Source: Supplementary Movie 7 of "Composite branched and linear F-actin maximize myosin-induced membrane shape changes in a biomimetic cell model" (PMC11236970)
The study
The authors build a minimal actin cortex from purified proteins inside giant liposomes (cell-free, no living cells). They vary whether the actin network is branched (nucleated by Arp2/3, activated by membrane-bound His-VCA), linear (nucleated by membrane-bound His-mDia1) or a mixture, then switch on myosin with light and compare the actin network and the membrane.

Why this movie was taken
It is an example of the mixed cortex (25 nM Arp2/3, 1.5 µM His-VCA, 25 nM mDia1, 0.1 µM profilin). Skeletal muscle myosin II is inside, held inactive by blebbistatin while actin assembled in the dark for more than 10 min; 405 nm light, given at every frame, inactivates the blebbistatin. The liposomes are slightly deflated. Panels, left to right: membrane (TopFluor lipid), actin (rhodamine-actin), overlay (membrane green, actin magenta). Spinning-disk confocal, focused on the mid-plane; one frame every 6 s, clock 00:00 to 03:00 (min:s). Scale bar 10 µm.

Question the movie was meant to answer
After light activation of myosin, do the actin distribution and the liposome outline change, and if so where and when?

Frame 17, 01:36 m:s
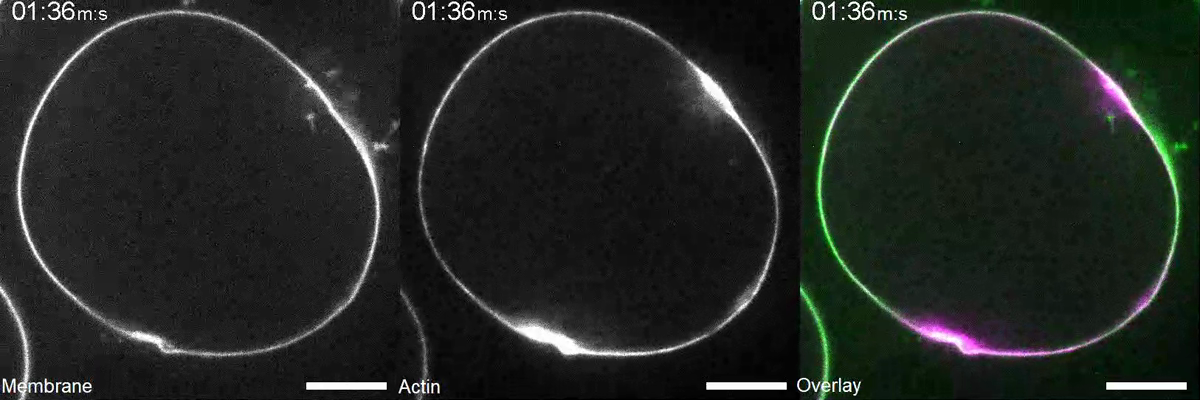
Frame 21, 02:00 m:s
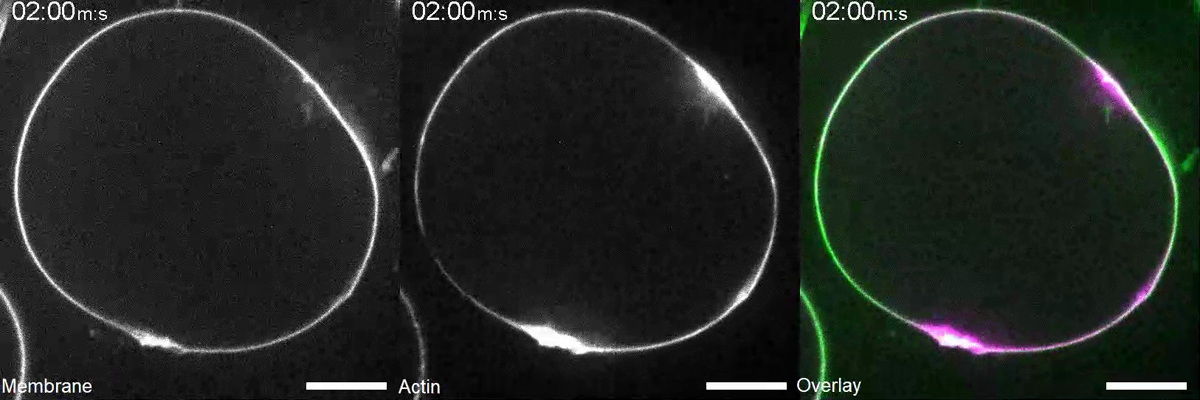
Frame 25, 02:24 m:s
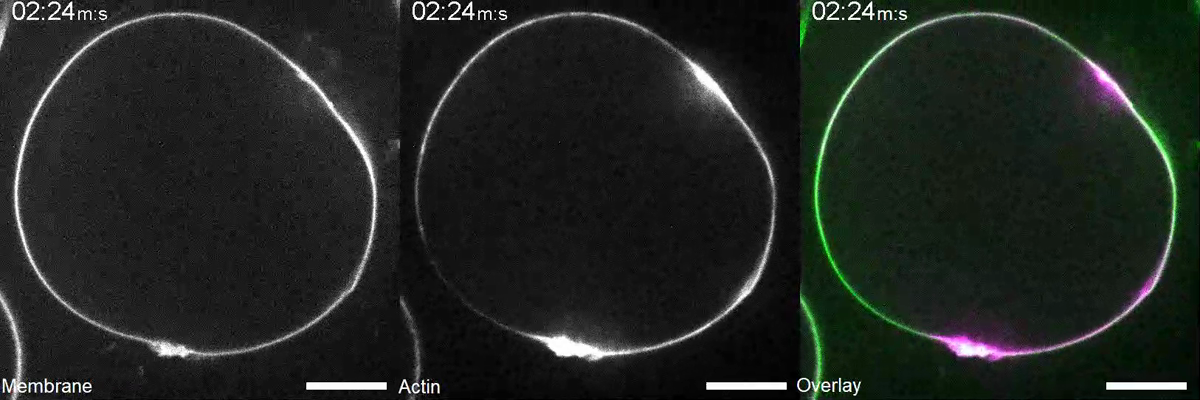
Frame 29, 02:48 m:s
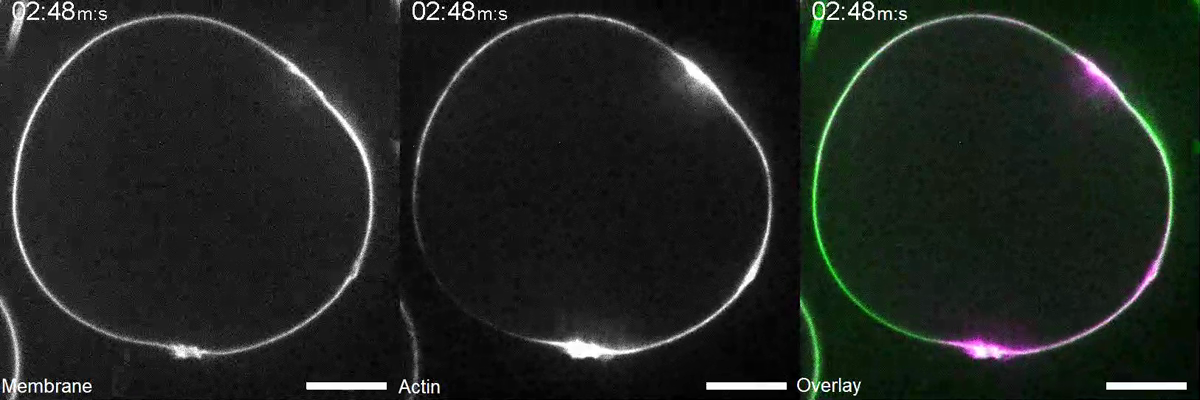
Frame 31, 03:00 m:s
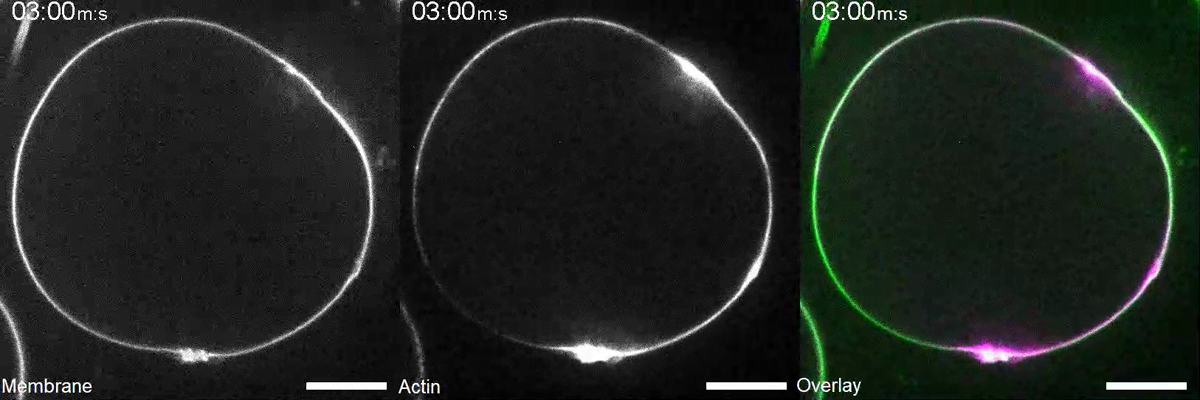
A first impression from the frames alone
The cortical gap seems to widen by in-place fading, not by retraction of its near edge. Seen: at 02:00 a short gap opens in the actin shell. A faint actin fleck just beyond the far edge seems to keep roughly the same distance from that edge until about 02:36, moving with the slow turning of the liposome. Meanwhile the thin line between the fleck and the lower focus grows patchy and fades along its length, with no obvious snap-back. Inference: if the near edge were reeled into the focus, the fleck should have moved toward it. The fleck instead suggests filaments were lost in place, by detachment from nucleators, disassembly or severing, after flow had thinned the shell. This partly competes with the notes' drainage explanation. Myosin-driven fragmentation of actin networks is known from other reconstituted systems. The fleck is very faint and could be a different piece in each frame.

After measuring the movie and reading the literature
Tearing actin shell: edge stays put while dimming
In one artificial actin shell, one hole opened and its edge nearest the contracting clump stayed within about half a micrometre for about half a minute while the thin shell beyond it faded, but a single slice through the sphere cannot show whether filaments were lost or slid out of view.

The tests that would decide the cause could not be run. The focus is clipped, the movie is one optical slice, and compression defeats tracking inside the faint arc. What follows is one gap in one liposome.

The question was whether the hole in the actin shell grows because its edge is reeled into the lower focus or because the shell fades where it lies. I unrolled the actin along the membrane outline in every frame, with a bright mark on the quiet shell as ruler.

The core observation holds. At 02:00 a gap about 3 µm long opens at lumen level. Its near edge, read by eye at about 15.2 µm from the mark, matches a weak fleck at 14.9-15.35 µm in 5 of 5 frames from 23 to 27. Meanwhile the focus edge withdraws from 29.2 to 31.9 µm. The line between them loses about 75% of its signal in 18 s, while shell actin is flat and the membrane dims only 217 to 201, so bleaching or defocus is not the main cause.

Several measurements speak against fading purely in place. Thinning came first: a bright feature slid some 8 µm into the focus and the future gap zone fell from 66 to 14 grey levels before opening. In 3 of 3 frame pairs during the fade a forward shift fits slightly better than none, though loss remains. The fleck is not distinct in frames 21-22, brightens from 27.7 to 36.1 by frame 26, and jumps after 27. The shell beyond the far edge fades too. The patchiness is no evidence, since empty control contours repeat as strongly.

The nearly static edge argues against simple recoil; it does not establish filament loss. The authors report asters across the surface (legend only), so actin sliding out of the slice would look the same. I favour flow, thinning and continued contraction partly out of plane (60%) over loss in place (25%).

None of five other movies showed the same gap. Movies 8 and 9 develop actin-poor zones; Movies 6 and 2 do not. One fading arc in Movie 8 has no consistent motion and is ambiguous. The paper presents such zones as polarized flow and cites Movie 7 only for deformation; Figs 1, 3, 4 and 5 were not viewed. Cortex rupture in liposomes and myosin fragmentation of membrane-bound actin at far lower ATP are known.

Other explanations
1. Loss of filaments in place (detachment, severing, disassembly), about 25%. For: nearly fixed edge, dimming over about 18 s, focus-box signal falls (551k to 491k, frames 20-23). Against: fleck brightens after frame 23, forward shift fits better, lumen beside the arc does not rise (22.8 to 21.8; dilution would hide it). Conservation untestable: the arc is about 3% of the focus-box signal (my estimate) and 546-610 focus pixels are saturated.

2. Reeling-in of the near edge, about 5%. Against: edge and fleck within about 0.5 µm for 36 s. The identity of the edge in frames 21-22 with the later fleck is inferred.

3. Stretching of a strip between fleck and withdrawing focus as the sole cause, about 7%. For: fleck-to-focus distance grows. Against: it lengthens by tens of per cent while the line loses about 75%.

4. Bleaching, defocus or display/codec artefact as the cause of the fade, about 3%. Against: stable shell, small membrane change and a fall in the overlay in frames 20-23. The codec does make fine texture and the late fleck untrustworthy.

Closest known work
Nearest: PMC11236970 (source, opened by keywords): same system, actin-poor zones by flow. Left as new: the nearly static near edge of one gap during fading, in one liposome.
PMC12139798 (opened by keywords): actomyosin in liposomes; cortex rupture or detachment starts blebs; severing in simulation. Differs: His-alpha-actinin coupling, blebs form, no post-gap fading in the returned passages.
PMC3545444 (opened by keywords): myosin fragments and compacts membrane-bound actin. Differs: flat bilayer, sparse filaments, fragmentation only at or below 1 µM ATP in its table, against about 5 mM here.
PMC10043271 (opened by keywords): actin retracts during liposome pore opening on a surface.
PMC7349012 (opened by keywords): flow in droplet cortices; no gap passage returned.

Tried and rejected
- Texture tracking in the faint arc: rejected, control contours correlate as strongly.
- Conservation of arc against focus: rejected, focus saturated and arc about 3% of its signal.
- Fleck tracking in a window from the far edge: unreliable in frames 18-22 and 29-31, redone in the shell frame, where frames 21-22 still gave no distinct fleck.
- Movie 4 contour trace failed.
- Movie 9 texture output was cut off; only frames and the kymograph picture were used.
- Movie 8 arc 300-340 degrees fades from 88 to 11 with no consistent lag. This could be read as in-place fading, but it lies where the flow appears to diverge and no codec control was run there.

